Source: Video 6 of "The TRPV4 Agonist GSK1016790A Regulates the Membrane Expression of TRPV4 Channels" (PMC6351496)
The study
The authors use TIRF microscopy, calcium imaging, BRET and surface biotinylation in HEK293 cells and human umbilical vein endothelial cells to ask how the selective TRPV4 agonist GSK1016790A (GSK101) relates to the traffic of TRPV4, a calcium-permeable cation channel, to and from the plasma membrane.

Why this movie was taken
It tests the role of dynamin, a GTPase involved in retrieving vesicles from the membrane. HEK293 cells stably expressing TRPV4 tagged with Venus (shown in grey; brighter means more tagged channel in the thin TIRF layer at the cell base) were pre-treated for 30 min with the dynamin inhibitor dynasore, then given 100 nM GSK101. Companion movies show untreated, GSK101-only and dynasore-only cells. Single panel after a title card; a 'GSK101' label with an arrow refers to the agonist, and white arrows are author annotations. Acquisition is stated as 10 Hz, at 37 °C for live cells. Printed clock, apparently min:s, reads 03:56 at the end. Scale bar 5 µm.

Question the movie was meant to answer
With dynamin inhibited, does the TRPV4-Venus signal near the membrane change after GSK101 is added, and if so how, where and when?

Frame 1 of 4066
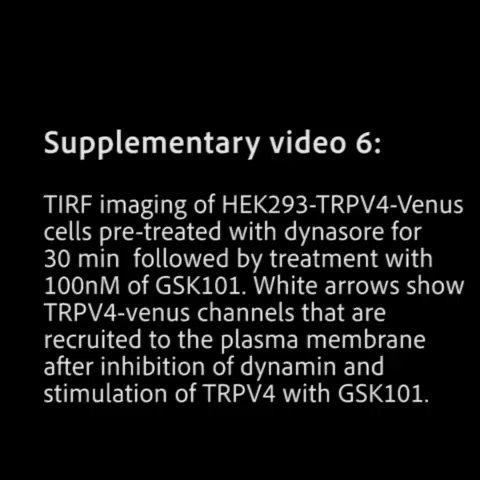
TRPV4 is a tetrameric cation channel that admits calcium when it opens, and how much calcium a cell takes in depends partly on how many channels sit in its plasma membrane. From other work, that number reflects a balance: vesicles deliver channels by exocytosis, while endocytosis removes them, often with dynamin, the GTPase that pinches budding vesicles off the membrane. GSK101 opens TRPV4, and the resulting calcium rise could alter both delivery and retrieval.

Here HEK293 cells carry TRPV4-Venus and have had 30 min of dynasore, so dynamin-dependent retrieval should be impaired before the agonist arrives. If GSK101 still drives delivery, channels should accumulate at the cell base; if it mainly drives dynamin-dependent removal, the loss should be blunted. TIRF reports Venus within roughly 100–200 nm of the coverslip, so a vesicle docked beneath the membrane can look like inserted channel, and the cell base pressing closer can also brighten the signal. Dynasore also has effects beyond dynamin, including on cholesterol and actin.

No cell is visible yet: the opening card gives only the treatment and the authors' reading that arrowed channels are "recruited" to the membrane. The resting distribution of TRPV4 therefore remains unknown, and recruitment is a claim to test against the coming frames.

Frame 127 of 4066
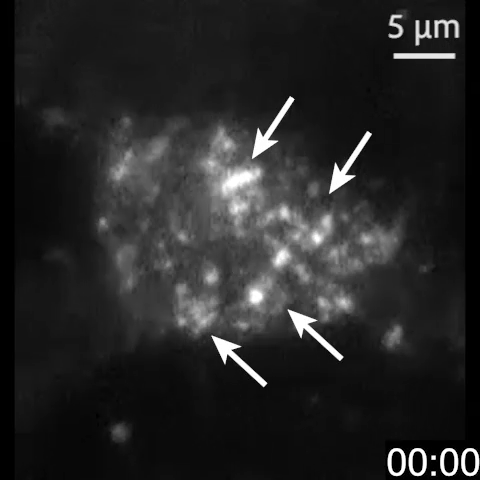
Before any visible sign of agonist, this dynasore-treated cell already holds a large, uneven pool of TRPV4-Venus at its base. The clock reads 00:00 and no GSK101 label is shown, so I take this as the dynamin-inhibited baseline. Over a footprint about 25 µm across, the channel is concentrated in puncta and irregular patches, including one bar about 3 µm long, above a dimmer, more even signal.

The dim signal is probably channel spread through the plasma membrane, perhaps with some in cortical ER. The small puncta could be docked vesicles, recycling endosomes or buds that stalled before scission. The larger patches are too big for single vesicles and may be vesicle clusters, ER close to the membrane, or places where the base adheres more tightly.

The authors' arrows are already present, some beside bright patches, so they do not date any arrival. Recruitment must show as a gain over this baseline, and without the untreated cell, dynasore's own contribution cannot be judged.

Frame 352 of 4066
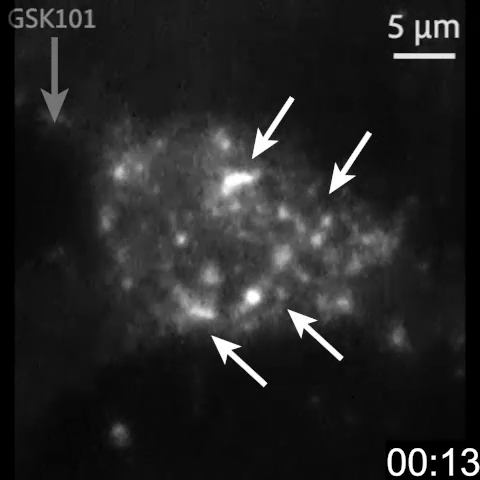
The agonist has reached the recording, with the GSK101 label on by 00:01, but up to 00:13 the cell shows no broad gain of TRPV4-Venus at its base. The footprint is unchanged and the dim signal between puncta keeps about the same share of the total. Each image seems to be stretched to its own brightest spot, so shifts between sites can be read but the cell's absolute level cannot. GSK101 usually raises calcium within seconds to tens of seconds in other work, so channels may already be opening, but this movie has no calcium readout and the drug may still be mixing in the bath.

What does change is local. One punctum in the left half of the cell sharpens at 00:11 and persists at 00:13, and a patch near the lower edge condenses into a short bar, while some neighbouring puncta fade. The large upper bar stays in place; the bright round spot by the lower right arrow loosens at 00:01 but is compact again within a second at the same place. That argues for anchored clusters or stable contacts rather than freely moving vesicles. This mixture of gains and losses is probably ongoing movement of carriers in the TIRF layer, which dynasore has not frozen, and is not yet recruitment.

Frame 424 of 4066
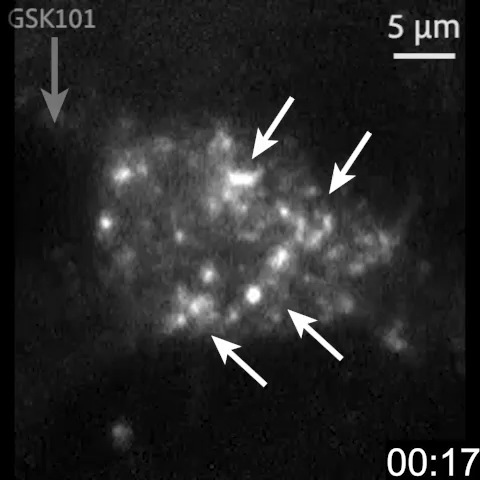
The cell is still reshuffling TRPV4-Venus at its base rather than accumulating it: some 15 s after the agonist label appeared, the footprint and dim signal show no sustained gain. The bar at the lower edge breaks into separate puncta that regroup from second to second, so it is more likely a cluster of mobile carriers than one fixed structure. Near the lower right arrow, a compact punctum appears at 00:16 and is gone about a second later. That fits a vesicle briefly entering the TIRF layer; fusion is possible, but I see no spreading of Venus into the surrounding membrane to support it.

On the right, puncta rearrange into a short chain, perhaps tubular endosomes or carriers on a shared track. The upper bar and round spot hold position while changing shape or brightness, as anchored clusters might. The left-half punctum loses about half its contrast by 00:14–00:15 but stays faintly visible at the same place, so the carrier has probably moved a little deeper rather than left. Dynasore clearly leaves this short-range traffic running.

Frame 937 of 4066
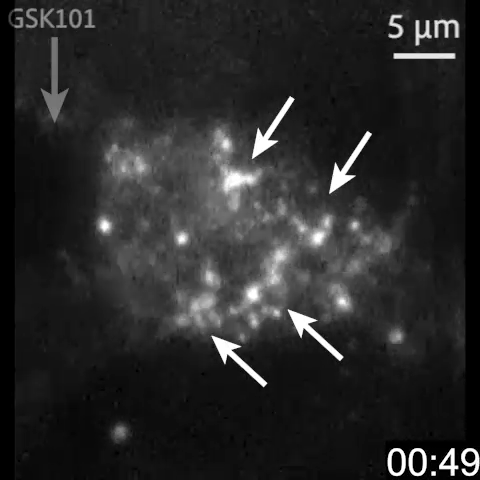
About 45 s after the agonist label appeared, the cell shows no broad rise of TRPV4-Venus at its base, but a few local gains are starting to last. The punctum in the left half of the cell, first seen at 00:11, keeps its place, strengthens from about 00:34 and jumps again at 00:48, when it stands out more than at any earlier time. A compartment that stays put while brightening could be an endosome filling, or one settling closer to the membrane. Near the lower right margin, a second punctum stands out from a dim patch by 00:25 and is still there at 00:49, and around the lower right arrow more discrete puncta gather from about 00:32. With no Venus spreading outward, I cannot call any of these fusion.

Elsewhere gains are offset by losses. The upper left patch brightens and fades repeatedly and ends dispersed, and the left-edge site flashes at 00:20, 00:40 and 00:49. The round spot I called anchored dims at 00:21 and is back by 00:26, so it is more likely a site carriers revisit, or one moving in depth. The upper bar persists but branches, perhaps a tubular or clustered compartment. Acute, cell-wide recruitment is not supported so far.

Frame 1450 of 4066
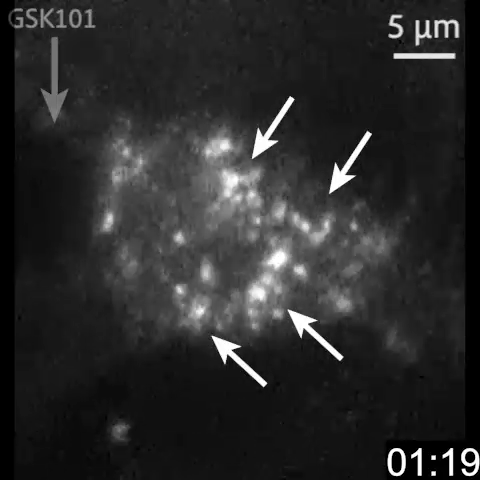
A little over a minute after the agonist label appeared, the cell is concentrating TRPV4-Venus at a few basal sites without a clear rise in the dim signal or a larger footprint. The punctum in the left half of the cell holds its place throughout and now has roughly three times the contrast it had in the first ten seconds, so it is a lasting local gain. The patch just above the upper bar also brightens, into a curved cluster by 01:04 that stays prominent to 01:19. Carriers are probably collecting at favoured docking or sorting sites, although local clustering of existing channels would look similar.

The diagonal chain near the lower right arrow is less steady: its lower node blurs at 01:03 and 01:15 and is compact and very bright again by 01:17–01:19, with more puncta around it at the end. The upper bar holds until about 01:14, then breaks into puncta spreading below it, as a tubule or vesicle cluster might when it disperses. The lower patch repeatedly condenses and scatters, and the lower right margin punctum has lost about a third of its contrast by 00:55, so that gain is fading. Traffic clearly continues under dynasore, but channel insertion remains unproven.

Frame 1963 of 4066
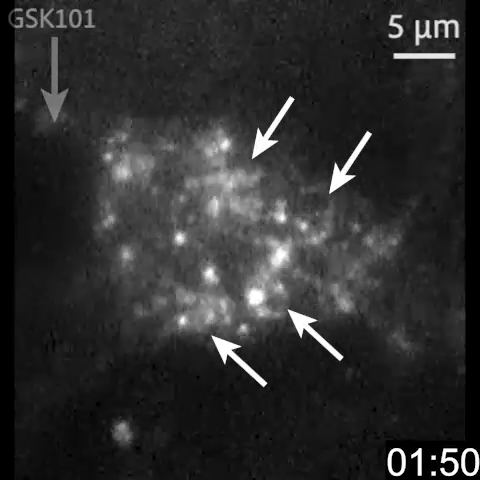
The cell now holds TRPV4-Venus most strongly at the two nodes by the lower right arrow, while the upper bar gives up its share. The lower node is a compact, bright round spot by 01:29 and keeps its place to 01:50, with only brief loosening, and the upper node stays present but changes shape. Such a fixed spot could be carriers tethered under the membrane, a maturing endosome, or channels trapped in a bud that dynasore keeps from pinching off. It keeps its signal rather than spreading it outward, so it does not show fusion.

The upper bar re-forms by 01:24 but only as a weaker structure, and is faint and diffuse by 01:50. Compared with the rest of the base it has lost about a fifth of its signal since the start, mostly after about 01:00, so this arrowed site is losing channel, or lifting from the coverslip, rather than recruiting. The cluster above it weakens too. The punctum in the left half of the cell flickers between faint and clear from 01:37 to 01:45 without moving, then recovers, suggesting movement in depth. Nearly two minutes after the agonist label, TRPV4 is being redistributed, without clear net accumulation.

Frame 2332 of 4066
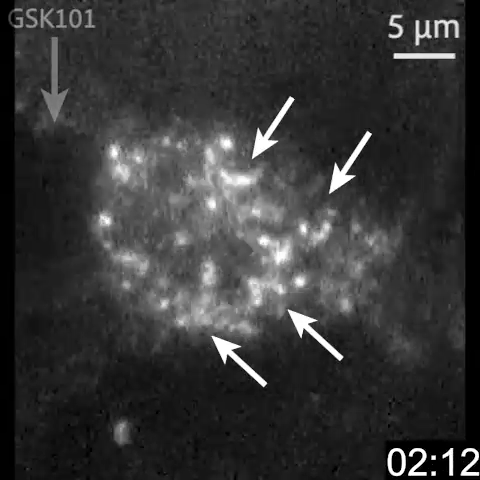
The cell is still regrouping TRPV4-Venus, and its left margin now gains a row of puncta. These appear by 02:01 and remain, with shifting shapes, to 02:12, while the central base stays comparatively sparse. Carriers may be collecting beneath the cell edge, or the edge may be pressing closer to the coverslip. At 02:12 the whole cell looks brighter, but the cell-free surround brightens with it and the strongest puncta have just loosened, so this is display stretching rather than recruitment.

The fixed spot by the lower right arrow proves less stable than I thought: it divides into a chain by 01:54, dims, brightens again from 02:01 to 02:08, then loosens into an irregular cluster. That favours a dynamic endosome or carrier cluster over a single bud trapped by dynasore. The upper bar re-forms as a weaker line where it faded, suggesting a lasting organizing site, perhaps a membrane contact or cytoskeletal track. Near the lower arrow, a bright cluster at 01:57 soon spreads into smaller puncta, more like dispersal than proven fusion.

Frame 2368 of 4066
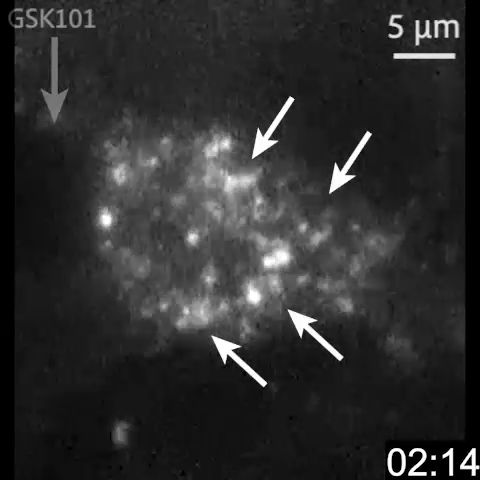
Over about two seconds the cell carries one of its longest-lived TRPV4-Venus compartments to a new place. The punctum in the left half of the cell, fixed at one spot since 00:11, dims at 02:12, is compact again by 02:13 and then runs about 1.2 µm toward the middle of the base in little more than a second. It stays compact all the way, leaves nothing behind and stops by 02:14. A straight run near 1 µm/s is typical of motor-driven transport on microtubules in other work, so this is probably an endosome or carrier released from one tether and caught by another, and it shows that long-range traffic survives dynasore. Its arrival brightens the central base without any delivery to the membrane being needed.

Near the lower right arrow, the irregular cluster condenses into one round spot by 02:13, then becomes a doublet that lasts to 02:14, while loose signal just below tightens into a second bright spot. Division of one compartment is possible, but two carriers moving apart would look the same. The left margin keeps one strong spot, but puncta below it fade. The brighter look at 02:12 has gone, as expected if it was only display stretching.

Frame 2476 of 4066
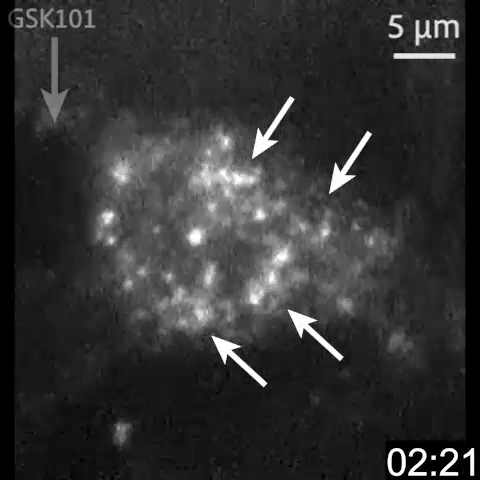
The cell holds its newly moved TRPV4-Venus compartment at the central base while reshaping the rest. The punctum that ran to the centre at 02:13–02:14 stays exactly where it stopped and becomes brighter and broader through 02:21, standing out about half again as much from its surroundings as before the run. Docking closer to the membrane would explain an immediate rise after arrival; an endosome taking in more channel would also fit. No surrounding halo of Venus indicates fusion. An elongated spot below it holds from 02:18.

By the lower right arrow, the two bright spots become bridged into a diagonal chain by 02:16–02:18, then resolve into several dimmer nodes by 02:21. They may therefore belong to one tubular endosome or shared track, rather than being independent docking sites. The left-margin spot alternates between compact, elongated and double forms, as tethered, tumbling carriers might. The upper bar loosens and re-forms. The footprint and the share of signal between puncta show no clear sustained gain, so cell-wide recruitment remains unsupported.

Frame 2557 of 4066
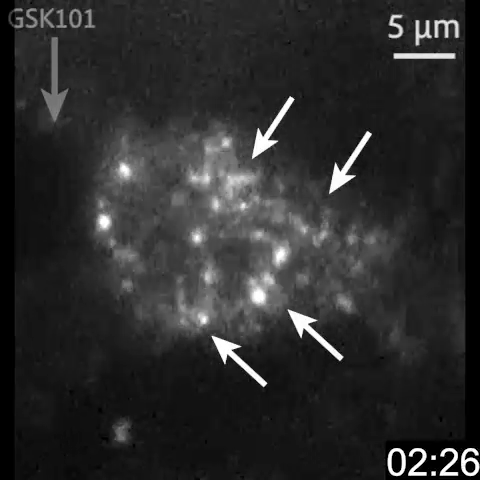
The cell is concentrating TRPV4-Venus into a few compact spots along its margins while looser clusters thin out. At the left margin, the double spot loosens and then tightens into one bright punctum by 02:22, which loosens briefly near 02:24 and is bright again at 02:26. Near the lower right arrow, the diagonal chain reduces to two dominant nodes; the lower one strengthens from 02:24 and is the brightest site at the end. Carriers sharing a tether or track probably gather there, or a tubular endosome is rounding up. A compartment settling closer to the membrane would look the same, and no outward spread of Venus indicates fusion.

The central punctum shrinks at 02:22 and again at 02:26, but between these dips it is clear and it never leaves its place. Dips this short fit a tethered compartment moving in depth better than a loss of its channels. The upper bar fragments by 02:26, and the lower patch thins to leave one main spot. With gains and losses side by side and no rise in the share of dim signal, this remains redistribution under dynasore, without evidence of net recruitment.

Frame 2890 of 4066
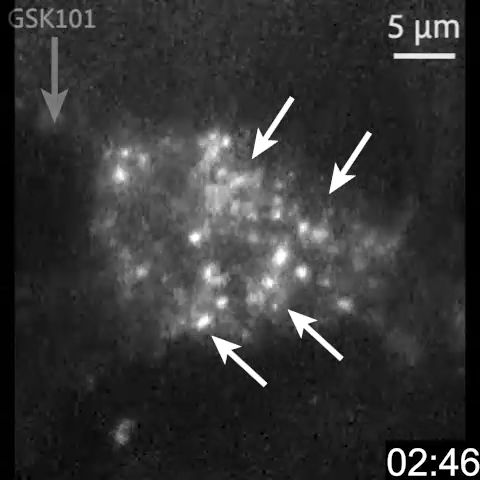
The cell keeps returning TRPV4-Venus to the same few basal sites, so occupancy changes faster than the sites themselves. The central punctum brightens by 02:29 and stays strong to 02:46, with only a shallow dip near 02:39, so the compartment that ran here at 02:13–02:14 is still in place half a minute later. Well inside the left margin, a second spot comes and goes but is bright at 02:31 and 02:42, where the base was empty in the first two minutes; this is another local gain. The left-margin punctum dims at 02:29, recovers by 02:30–02:32, then fades.

By the lower right arrow, the nodes join into a nearly continuous curved band at 02:39 and separate by 02:42. At 02:46 the upper node remains while the lower breaks into dimmer puncta, consistent with one tubular endosome or with carriers crowding along a track. The upper bar blurs into surrounding haze at 02:42, then partly re-forms; this local haze could be dispersed vesicles or membrane channel. Puncta look more numerous at 02:46, but the footprint is unchanged and no lasting cell-wide gain shows.

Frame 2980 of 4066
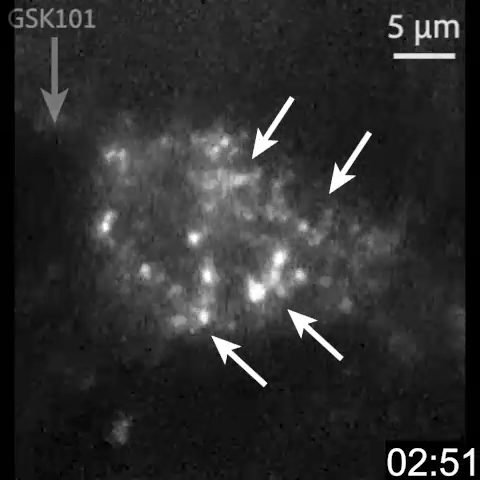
The cell shifts TRPV4-Venus back into a few strong basal sites while its upper and right parts thin out. Near the lower right arrow, the lower node, which had just broken into dim puncta, is compact and very bright again by 02:47 and stays so to 02:51. As it brightens, the upper node loosens into a faint, curved patch, then re-forms from 02:49 and joins the lower one as a chain. This could be one tubular endosome shifting its contents or depth, or carriers moving along a shared track; the retained signal gives no sign of fusion.

The left-margin site, which had faded, refills by 02:48 as an elongated spot, dims briefly at 02:50 and recovers, while the central punctum holds throughout, supporting reuse of tethered sites. The upper bar gains a bright end at 02:47, then blurs. The more numerous puncta at 02:46 did not last, so nearly three minutes after GSK101 this remains redistribution under dynasore rather than visible net recruitment.

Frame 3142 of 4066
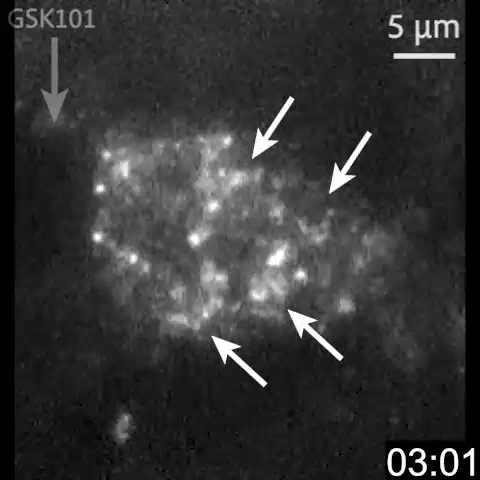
The cell passes TRPV4-Venus between neighbouring basal sites, and gains at one are offset by losses at another. By the lower right arrow, the lower node is round and very bright at 02:56–02:58, then loosens into a dimmer patch by 03:01 as the upper node strengthens. This roughly reverses the shift seen around 02:47, as expected if the two share a tubular endosome or track, though independent changes in depth could look the same.

Near the lower arrow, the cluster draws into a thin strand about 3 µm long at 02:59, then spreads into a curved band, which supports tubules or aligned carriers there. The central punctum keeps its place throughout, so it is probably tethered. A row of puncta leads inward and down from the left margin by 02:53 and is still there at 03:01. Its inner spot is the steadiest member, at a place that held no punctum in the first two minutes, so it is a local gain, perhaps of carriers on a shared track. The margin spot itself flickers, fading at 02:59 and back by 03:00–03:01. The footprint and the share of dim signal show no sustained gain, so net recruitment remains unsupported.

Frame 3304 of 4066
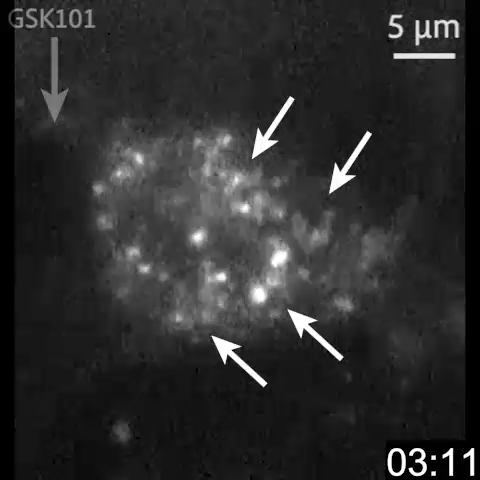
The cell gathers TRPV4-Venus back into compact basal sites while the strands and rows between them thin out. By the lower right arrow, the lower node rebuilds from a loose patch from 03:04 and, after splitting briefly around 03:06, is round and very bright by 03:11. The upper node loosens at 03:04–03:05, but is compact and bright again at the end. With both nodes strong together, the one-for-one exchange I suggested is weakened; separate carrier visits, or each compartment moving in depth, fit as well.

The central punctum rounds up by 03:05 and holds, while its upper neighbour fades by 03:07. That neighbour leaves no visible halo, so a carrier moving deeper or away is more likely than fusion. The left-edge spot and much of its inward row fade, but the inner spot of that row persists and is at its strongest yet, so this site continues to gain. The curved band near the lower arrow also disperses. The unchanged footprint and steady share of dim signal still suggest redistribution under dynasore, without clear net recruitment.

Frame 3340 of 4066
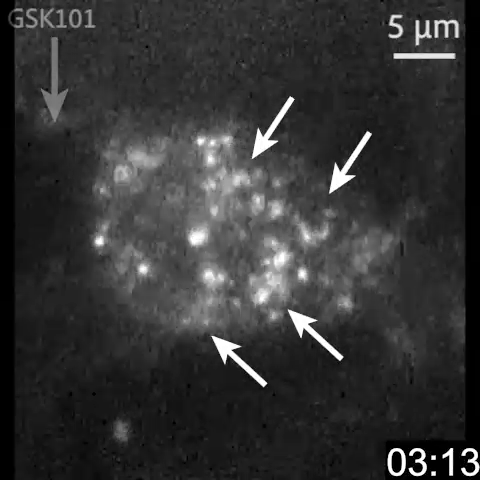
The cell breaks up its brightest TRPV4-Venus site while neighbouring sites refill. By the lower right arrow, the lower node loosens into a broad, dim patch within 03:11, resolves into separate spots by 03:12 and ends as an irregular cluster. Spreading like this could resemble fusion, but the signal draws back into compact spots, which inserted channels diffusing through the membrane should not do. A cluster of carriers separating, or a tubular endosome being remodelled, fits better. The upper node stays bright for most of this and loosens only at the end, so the two are at least partly independent.

The lower left punctum likewise blurs to a faint patch at 03:12 and is compact again by 03:13, as expected of a tethered carrier moving in depth. The central punctum persists and ends brighter, and a small spot just right of the nodes becomes more prominent. The dim signal and footprint still show no sustained gain, so this remains local redistribution under dynasore.

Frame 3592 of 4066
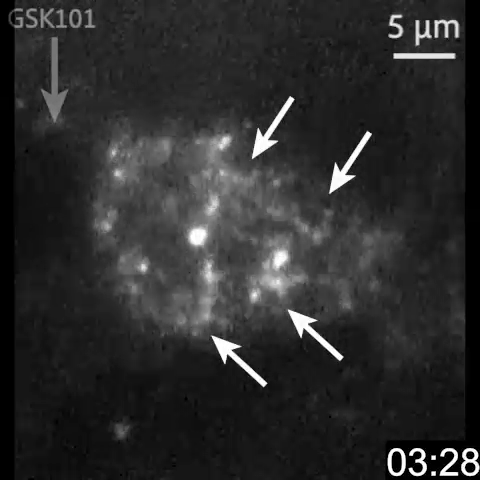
The cell rebuilds TRPV4-Venus most strongly at the central site while much of its right half loses discrete puncta. The central punctum shrinks and dims at 03:15–03:18, returns at the same place by 03:20, and is larger and brighter at 03:25–03:28 than at 03:13. A dip and refill at one fixed position fits a tethered endosome moving in depth or collecting carriers. It stays compact, so nothing indicates fusion.

A second round spot just above it is bright at 03:25 but elongated and dimmer by 03:28, so that arrival is brief. Below, looser signal lines up toward the lower edge, possibly carriers along a cytoskeletal track. By the lower right arrow, the upper node dominates at 03:18, the lower at 03:20, both are bright at 03:23, and the lower then loosens, again favouring partly independent compartments.

The patch beside the upper arrow swells by 03:18 and then thins. With the footprint unchanged and no sustained rise in dim signal, the central gain is local, without visible net recruitment.

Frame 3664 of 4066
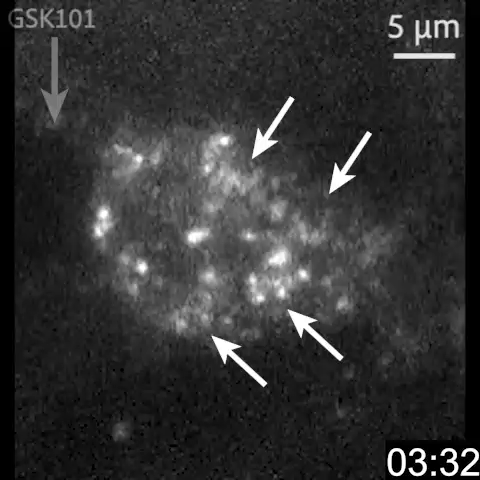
The cell refills its left-margin site with TRPV4-Venus while the central compartment changes shape in place. The margin signal is loose at 03:28, brightens into a spot from 03:29 and is a strong double spot at 03:32. Renewed filling at a site that has emptied before fits carriers returning to a tether under the cell edge, though the edge settling closer to the coverslip would look similar. The central punctum shrinks slightly by 03:30, rounds up at 03:31 and is elongated at 03:32 without moving away, as a tethered endosome turning or becoming tubular might. Its contrast with its surroundings barely falls, so it keeps the gain seen at 03:25–03:28.

By the lower right arrow, the upper node persists while the signal below it resolves into several separate puncta, suggesting a carrier cluster coming apart. A spot above and to the right of centre appears at 03:31 and is gone within about a second, with no visible halo to indicate fusion. Discrete puncta return to the right half, so their earlier loss was temporary. The footprint is unchanged, and extra image grain makes the last dim signal hard to compare; net recruitment remains unsupported.

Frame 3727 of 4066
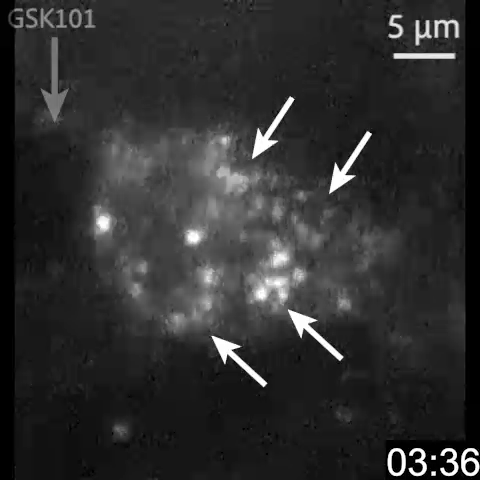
The cell draws TRPV4-Venus back into a few compact basal sites while its upper clusters thin out. The central punctum is round again by 03:33 and stays bright in place to 03:36, so the elongation I described was a brief change of shape rather than a loss. A tethered endosome rotating, or a short tubule retracting, would explain this. The left-margin site contracts to one spot, nearly disappears twice over the next second or so, and is very bright at the end. Swings this fast at a fixed place favour movement in depth over repeated delivery and removal.

By the lower right arrow, separate puncta regroup with the upper node into a denser cluster by 03:35, reversing the recent scatter, as carriers held in one region might do. The upper bar forms a dense patch around 03:34, then fades, and the lower left punctum also dims. The last image is smoothed, so lost fine puncta are uncertain. The footprint is unchanged and the dim signal does not rise, so net recruitment remains unsupported.

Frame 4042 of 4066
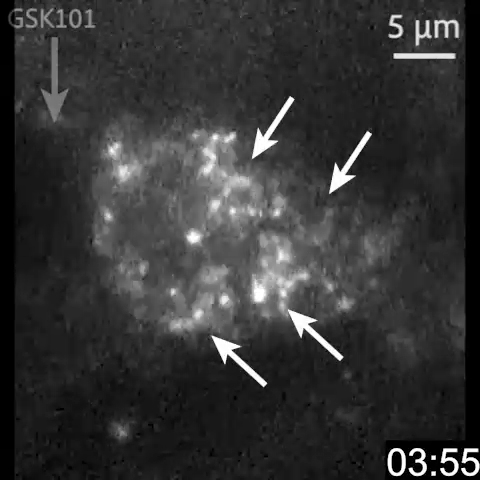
The cell ends the recording still moving TRPV4-Venus among long-used basal sites, with the upper clusters refilling as the left margin empties. The margin site holds one or two strong spots until 03:45, then dims and stays weak. Two puncta at the upper left stand out from 03:39, fade at 03:52 and return. Beside the upper arrow, puncta give way to a curved strand about 3 µm long at 03:52, then a branched chain by 03:55, which fits a tubular endosome or carriers lined up on a track. The lower right cluster regroups around a very bright lower node.

The central punctum stays in place throughout, probably as a tethered compartment. It has been visible since 00:11, has sat here since its run at 02:13–02:14 and is the most durable local gain. By contrast the upper bar and the tapered right end of the cell now hold a smaller share of the channel than at the start, so two of the arrowed regions have lost ground. With the footprint unchanged and a steady share of dim signal, I see redistribution rather than net recruitment. Display stretching hides the absolute level: the cell has faded against its cell-free surround, by bleaching, loss of channel or both.

